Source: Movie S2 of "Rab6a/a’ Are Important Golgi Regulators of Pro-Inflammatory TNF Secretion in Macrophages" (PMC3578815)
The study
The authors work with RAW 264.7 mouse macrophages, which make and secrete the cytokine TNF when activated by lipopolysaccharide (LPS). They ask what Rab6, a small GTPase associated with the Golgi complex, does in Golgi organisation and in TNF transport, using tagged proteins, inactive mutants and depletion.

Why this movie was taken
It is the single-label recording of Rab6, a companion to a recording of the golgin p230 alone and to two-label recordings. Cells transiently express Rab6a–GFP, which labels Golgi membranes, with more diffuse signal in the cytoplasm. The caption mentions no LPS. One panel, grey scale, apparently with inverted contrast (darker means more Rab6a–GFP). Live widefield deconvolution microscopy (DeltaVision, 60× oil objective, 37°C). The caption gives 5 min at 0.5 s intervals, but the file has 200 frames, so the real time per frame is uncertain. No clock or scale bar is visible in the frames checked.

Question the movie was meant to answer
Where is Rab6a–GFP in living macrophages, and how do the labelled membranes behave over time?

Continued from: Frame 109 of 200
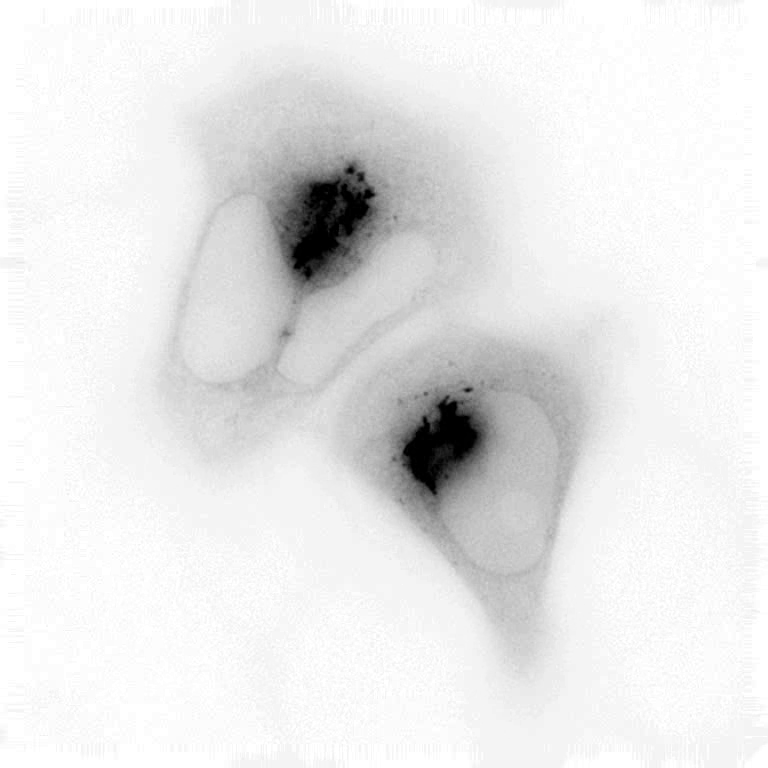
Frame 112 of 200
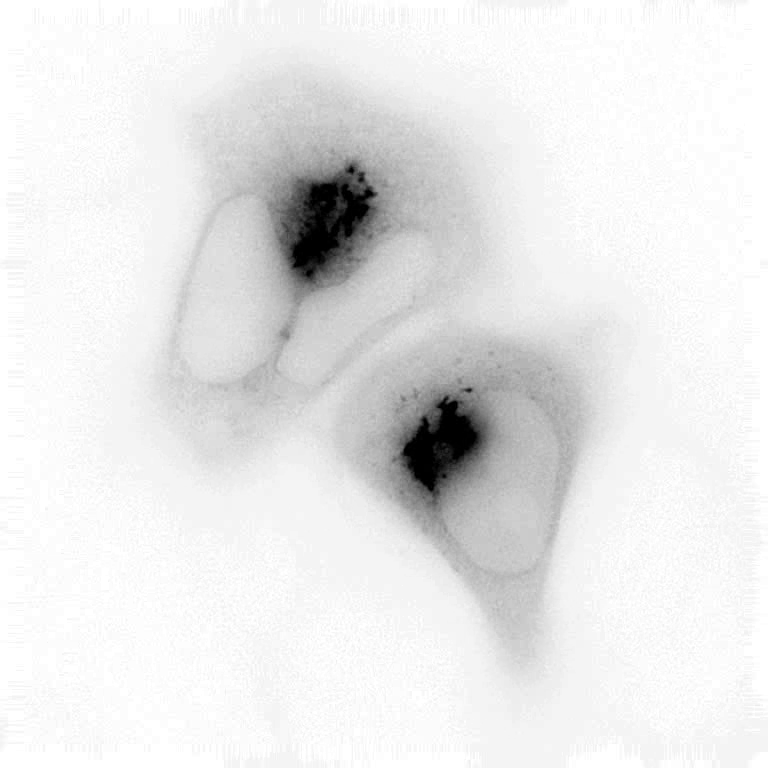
The lower macrophage sends a small Rab6a carrier outward within these three frames (about 1.5 to 4.5 s), while both ribbons and the rod beside the nucleus stay put. The small punctum that had been edging away from the rod's outer end now speeds up and advances through the cytoplasm away from the Golgi, moving in a consistent direction at each step. This is directed transport, probably by a motor on a microtubule, and it makes the rod's position a likely waiting or departure site for carriers. The punctum's formation from Golgi membrane was not seen.

The start and end are probably at similar focus: the internuclear element and the lower Golgi's paler centre disappear in the intervening moments and then return in place. Comparing these two ends, the broken row of puncta has given way to short, angled elements on the side away from the nucleus, so carriers there probably moved too, although individual ones cannot be matched.

The internuclear element's return also corrects my last note: its fading was probably focal, not loss of Rab6a membrane, and it remains confined.

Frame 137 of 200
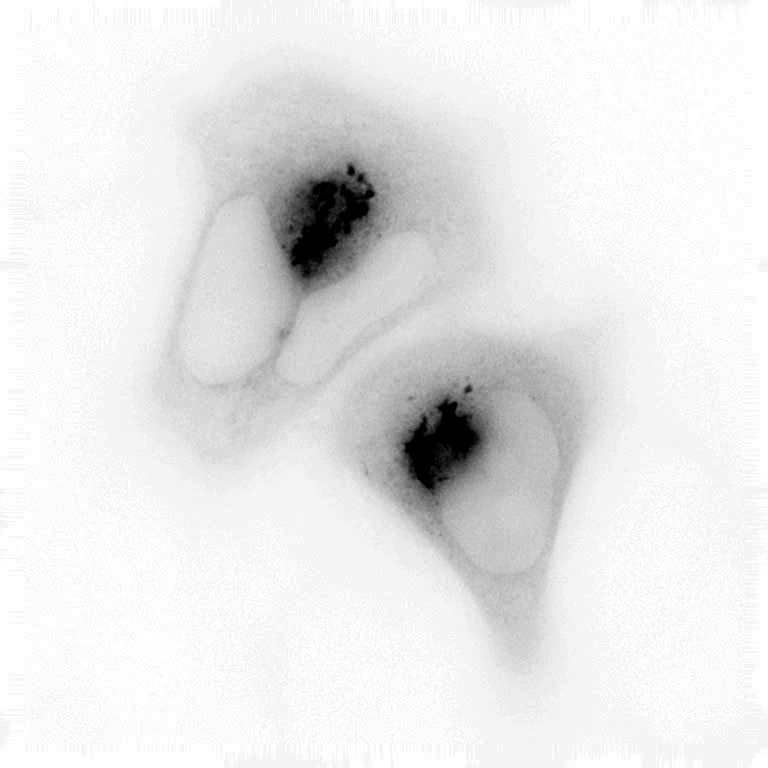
The lower macrophage transports a Rab6a carrier from beside its Golgi to the cell margin during the second half of this interval (roughly 12 to 38 s). It emerges next to a parked punctum just outside the ribbon's shoulder away from the nucleus, stretches briefly into a thin, beaded tubule, then compacts into a single short element. This element can be followed in every frame along a curved path across the opposite flank, lying along its direction of travel, and it slows close to the margin. It covers about a third of the nucleus's length; if the nucleus is about 10 µm long, the speed is roughly 0.2 to 0.7 µm/s, depending on the frame rate. Such persistence fits motor-driven movement on a microtubule, and RAB6 vesicles in HeLa cells average 0.9 µm/s [PMC5665954]. Fission from the ribbon itself and fusion at the surface are not seen.

The ribbon stays in place, while the rod beside the nucleus rounds up, lengthens at a new angle and ends as a dot near its starting site, as a tethered tubule or carrier changing orientation would. Most other puncta away from the nucleus become sparser, perhaps through departure, fusion or focus. The upper Golgi and internuclear element persist with only minor change, again favouring confinement of that element.

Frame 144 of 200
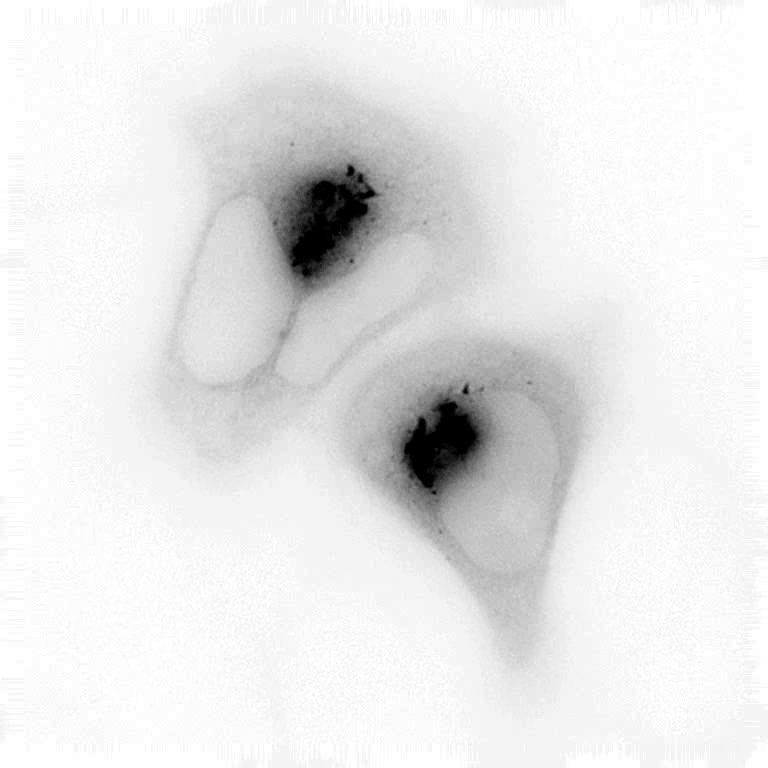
The lower macrophage sends out another Rab6a carrier in this interval (roughly 3.5 to 10.5 s). A small punctum leaves the area beside the parked punctum near the nucleus and runs almost straight along the nuclear edge, away from the Golgi, covering about a quarter of the nucleus's length in five frames. The parked punctum itself stays put and becomes more angular, so this site probably holds one carrier while others depart. On the opposite flank, the carrier that crossed the cytoplasm stops advancing near the margin and fades where it is; it may have docked or slipped out of focus, since both Golgi complexes also blur then, and fusion is not shown.

The ribbon stays beside the nucleus while the notch on its shoulder deepens by about midway, leaving a narrow process that is still attached. Motor pulling on a tubule or shifting cisternae could do this, although focus probably contributes.

In the upper cell, a small spot appears beside the Golgi, facing the right nucleus, and remains in nearly the same place to the end, perhaps a paused carrier whose origin is unseen. Several other puncta sharpen in both cells only at the end, so focus probably contributes more than a burst of budding. The internuclear element thins where it lies, as it has before.

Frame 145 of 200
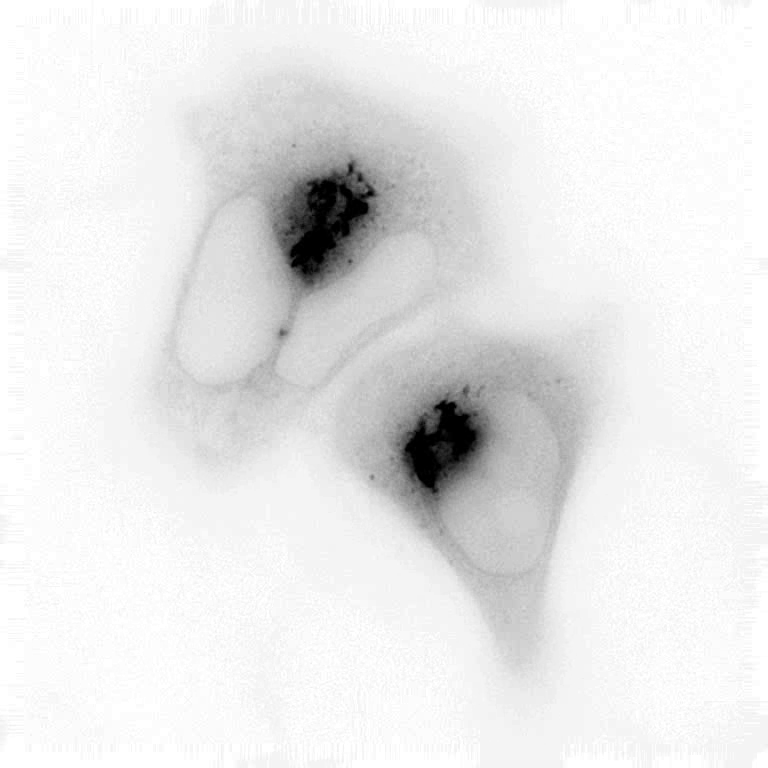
Neither Golgi complex is likely to have remodelled in this single step (about 0.5 to 1.5 s); a focal change best explains why both show more internal structure at once. The upper Golgi resolves into lumps and short elements around paler spaces, and the lower ribbon's central gap reappears beside its persistent notch. The internuclear element also returns as a compact dot where it had thinned, so that thinning was probably focal and the element remains confined.

The lower cell's flank carrier probably returns with it. A distinct Rab6a spot now lies near the margin, about one spot diameter from where the travelling carrier stopped and faded. It is most likely the same carrier back in focus and parked there, so its earlier fading is poor evidence for fusion.

The small spot between the upper Golgi and the right nucleus keeps its place, supporting a paused or tethered carrier. Beside the lower nucleus, the angular punctum fades where it sits while the fine puncta along the lower flank are lost, as expected if they left focus. A punctum lies farther along the route taken over the nucleus, but too far ahead to match to the earlier carrier safely.

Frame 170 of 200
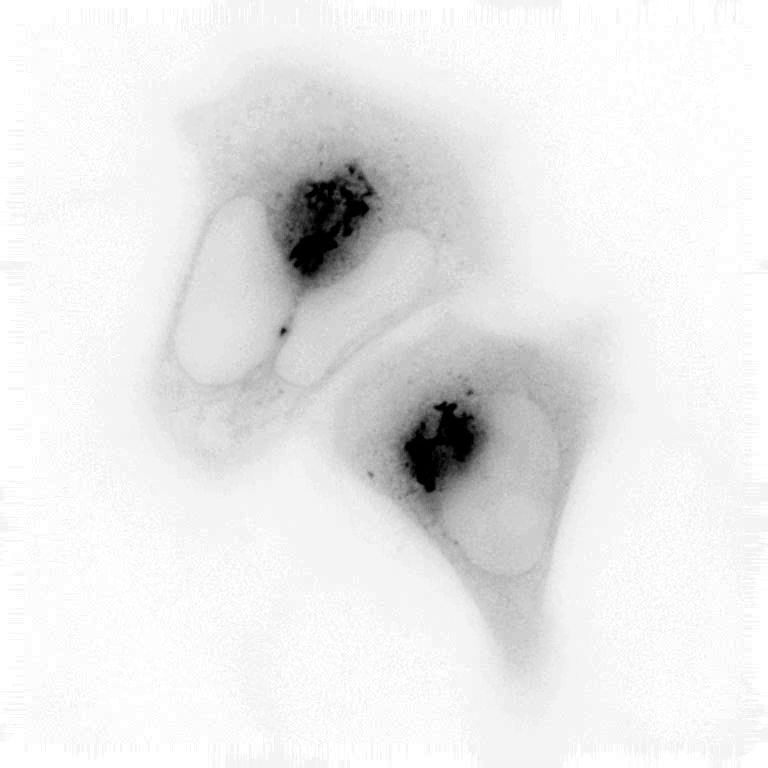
The lower macrophage keeps its Golgi ribbon in place for roughly 12 to 38 s, and the Rab6a spot near its flank margin stays parked, shifting only slightly. Since a carrier had travelled to this place, the pause looks like docking or tethering after transport; in other cells the RAB6 effector ELKS promotes docking of such carriers at the plasma membrane [PMC5474736]. No loss of the spot or spread of its signal is seen, so fusion is not shown.

Another carrier shows the opposite sequence. A punctum held between the ribbon's lower tip and the nucleus stays still for much of the interval, then late on moves in consecutive frames into the cell's tail, away from the Golgi. Carriers here can therefore pause and then run.

Above the ribbon, puncta thin out early, then several return late in the same area, one of them distinct beside the nucleus, which could reflect repeated use of this zone or re-entry into focus. The ribbon's notch persists while its central gap fills with signal in the last third; cisternae could be shifting, although focus probably contributes.

In the upper cell, the spot facing the right nucleus is lost early without a visible path. The internuclear element darkens, fades and darkens again in place, still confined.

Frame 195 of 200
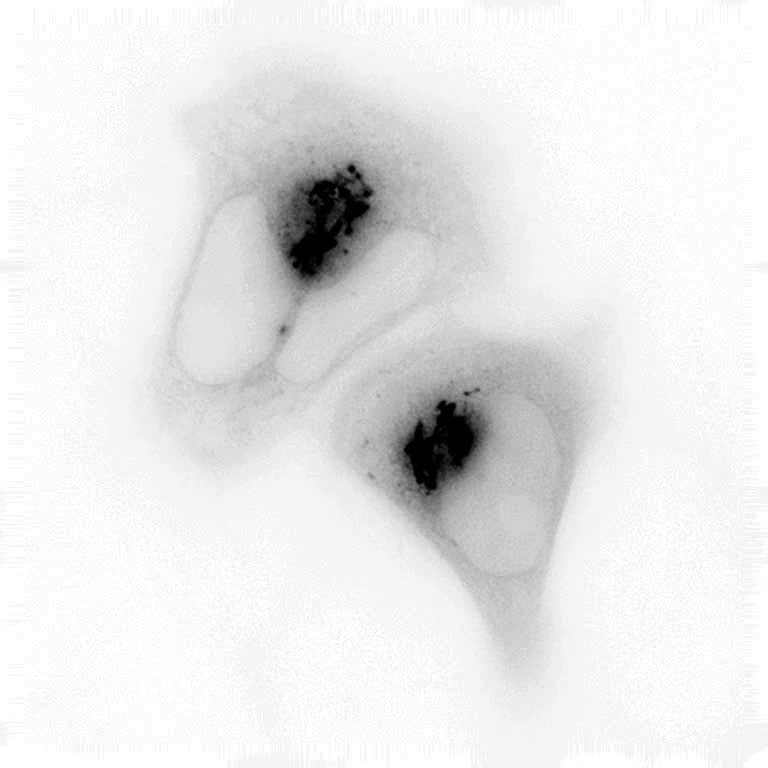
The lower macrophage keeps its Golgi ribbon beside the nucleus for roughly 12 to 38 s, while a Rab6a carrier or tubule just outside it lengthens without leaving. The punctum near the nucleus extends into a slanted rod by about a third of the way through and goes on growing to about twice its starting length, its outer end advancing more than its Golgi-facing end. It ends flatter and beaded, as a dot beside a short rod. Motor pulling on a tethered tubule could explain the stretching; the beading could be fission or two carriers lying end to end. No link to the ribbon is visible.

Below the ribbon, a thin Rab6a tubule runs briefly along the flank from a hooked process at the rim, clearest about a third of the way through, then is no longer distinct. Later a punctum in the tail moves back toward the Golgi, so traffic there runs both ways.

The parked flank spot barely moves. The ribbon's notch deepens into a cleft between its lobes.

The upper Golgi resolves into finer elements around paler spaces, perhaps partly through focus. A small spot facing the right nucleus reappears within the first few frames and persists, again suggesting a docking zone, while the internuclear element varies in density but stays confined.

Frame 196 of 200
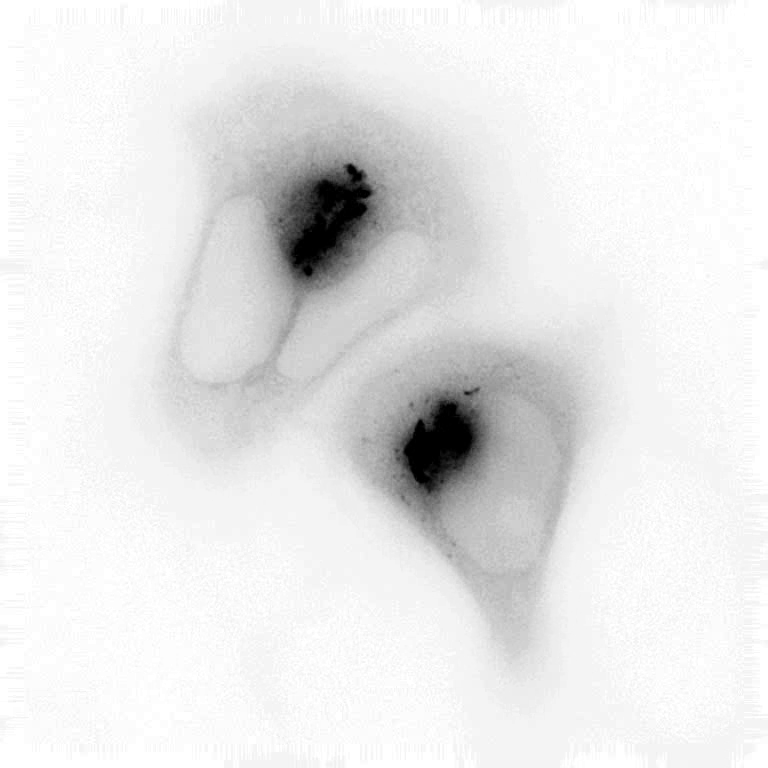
The Golgi complexes probably did not remodel in this single step (about 0.5 to 1.5 s); a focal change again explains why Rab6a elements merge in both cells at once. The upper Golgi loses its fine inner spaces, and both the internuclear element and the small spot facing the right nucleus vanish without a visible path. The lower ribbon keeps its outer notch, but the inner cleft fills with signal, so the deepening in my last note was probably at least partly focal.

The Rab6a rod beside the lower nucleus stays in place and now looks nearly continuous, still thicker at one end. This favours one tethered tubule or carrier over the completed fission I considered earlier, although two touching carriers could look the same.

The lower cell's flank spot is lost while other puncta appear along that margin and above the ribbon. These are probably different carriers entering focus; neither export nor budding can be traced.

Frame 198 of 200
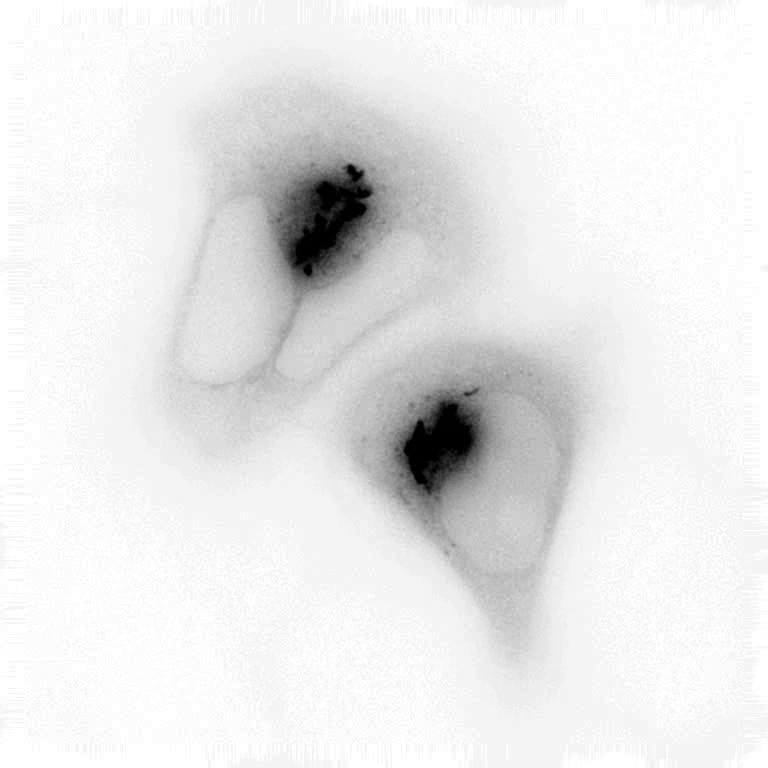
The lower macrophage's Rab6a rod stays beside its nucleus for these roughly 1 to 3 s, and it is now a continuous, slightly curved element of fairly even thickness. It keeps nearly the same position and tilt as the thick end and gap even out. This supports a single bendable tubule or elongated carrier held in place over completed fission, although two touching carriers are not ruled out. It does not lengthen toward the cell edge, so there is no sign of export.

The Golgi ribbons keep their layout. The upper one again shows paler spaces between its elements, and part of the lower one also looks less solid, so the merging in the last note was probably focal.

Puncta above the lower ribbon persist as a group, but individual ones cannot be matched, consistent with a zone where carriers linger. A faint spot beside the upper Golgi appears and disappears within one step, too briefly to count as transport.

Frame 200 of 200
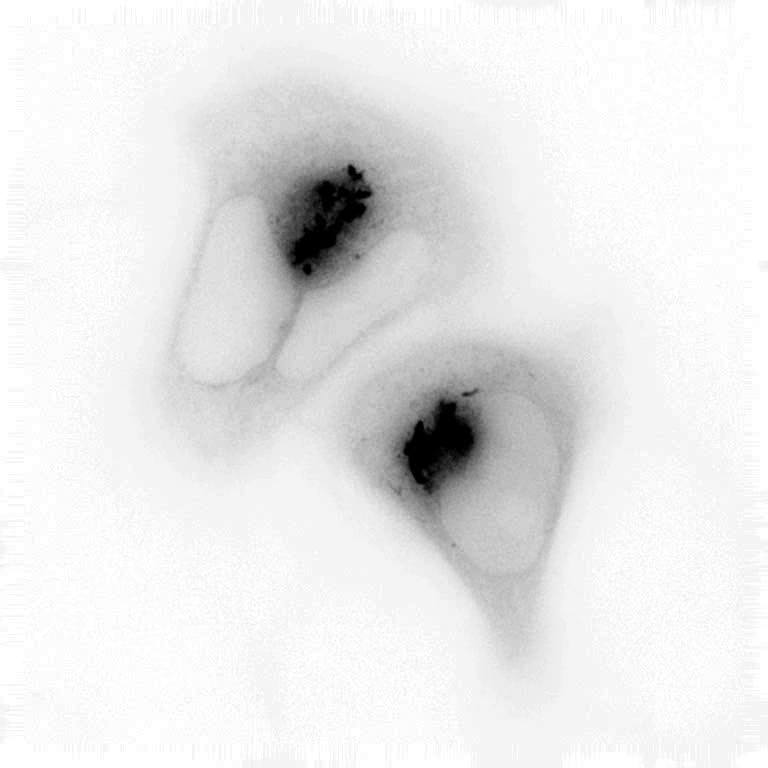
The lower macrophage's Rab6a rod remains held beside the nucleus as the recording ends, about 1 to 3 s later. It straightens and then thickens toward its Golgi-facing end without moving off, as a tethered tubule or elongated carrier might, although slight focal change could also alter its thickness.

In the upper cell, a spot facing the right nucleus becomes distinct and sharpens in place, slightly farther from the Golgi than the one lost a few frames ago. It may be that carrier after a short shift or a different one stopping in the same zone. The internuclear element is at most a faint thickening. Puncta above the lower ribbon and along its flank become sparser, with no traceable departures in these last frames.

Across the movie, Rab6a-positive Golgi ribbons keep their perinuclear position while their edges change and small membranes nearby pause, move or run outward. The clearest carrier travelled from beside the lower Golgi to the cell margin and then appeared to park there. This fits a lasting Golgi scaffold that serves local and outward membrane traffic, with one probable budding event at the ribbon's lower tip. Rab6a exchange, fusion at the surface and TNF delivery are not shown.

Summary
GTP-bound Rab6 is known to sit on Golgi membranes, recruiting tethers and motor adaptors, and to return to the cytosol after GTP hydrolysis. Here, Rab6a–GFP is concentrated on one perinuclear Golgi complex in each of two macrophages, over a weaker cytoplasmic signal. Both complexes keep their positions for the whole recording, about 100 s at 0.5 s per frame or 300 s if the file spans five minutes.

Focal shifts cause most of the early change and recur later, for example at frames 110–111, 144–145 and 196. Against this steady scaffold, the lower cell shows membrane traffic. At frames 37–45 a bud on the ribbon's lower tip is drawn into a tubule whose end appears to separate. Small carriers run outward at frames 56–62, 105–113 and 139–144. The clearest carrier emerges beside the ribbon's shoulder and crosses to the cell margin at frames 126–139, where a spot, probably the same carrier, stays parked from 145 to 195. Near the nucleus, a punctum alternates between dot and rod from about frame 95 and doubles in length at frames 170–195. No fusion with the surface is seen.

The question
The movie answers "where" clearly. Rab6a–GFP lies mainly on a compact, many-part Golgi beside the nuclei, with minor pools in the cytoplasm and in small peripheral structures (frames 1, 44, 96, 145 and 200; frame 4 for puncta at the cell margins).

It also answers "how do they behave" in outline. The Golgi complexes persist and their edges change, while small Rab6a carriers pause for long periods and sometimes run, mostly outward (frames 105–113, 126–144 and 160–170), with one moving back toward the Golgi (185–191). Straight or smoothly curved runs fit motor transport on microtubules, but no microtubule is labelled. Focal drift and a single plane hide most origins and destinations. Rab6 exchange, fusion and TNF delivery are not tested.

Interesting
1. A Rab6a punctum or rod recurs between the lower Golgi's upper edge and the nucleus from about frame 95 to 200, and at least two small carriers set off from beside it (frames 105–113 and 139–144). It could be a tethered tubule at a departure site; in HeLa cells RAB6 vesicles leave the Golgi at a few fission hotspots [PMC5665954]. I am fairly sure of the runs and unsure that the rod is their source. Fast volumetric imaging with labelled microtubules, plus nocodazole or inhibition of KIF20A or myosin II, would test this.

2. One carrier travels to the flank margin and then seems to stay there for about 50 frames (25–75 s). This could be docking before fusion. I am sure of the journey and moderately sure that the parked spot is the same carrier, because focus was lost between them. Imaging near the membrane with a pH-sensitive cargo, with and without ELKS, would show whether it fuses.

3. A Rab6a element stays between the upper cell's nuclei from frame 5 until it is barely visible at frame 200. It could be a detached Golgi element or a stalled carrier; its repeated fading is probably focal. I am fairly sure that it is confined. Staining for cis- and trans-Golgi markers, or correlative electron microscopy, would identify it.

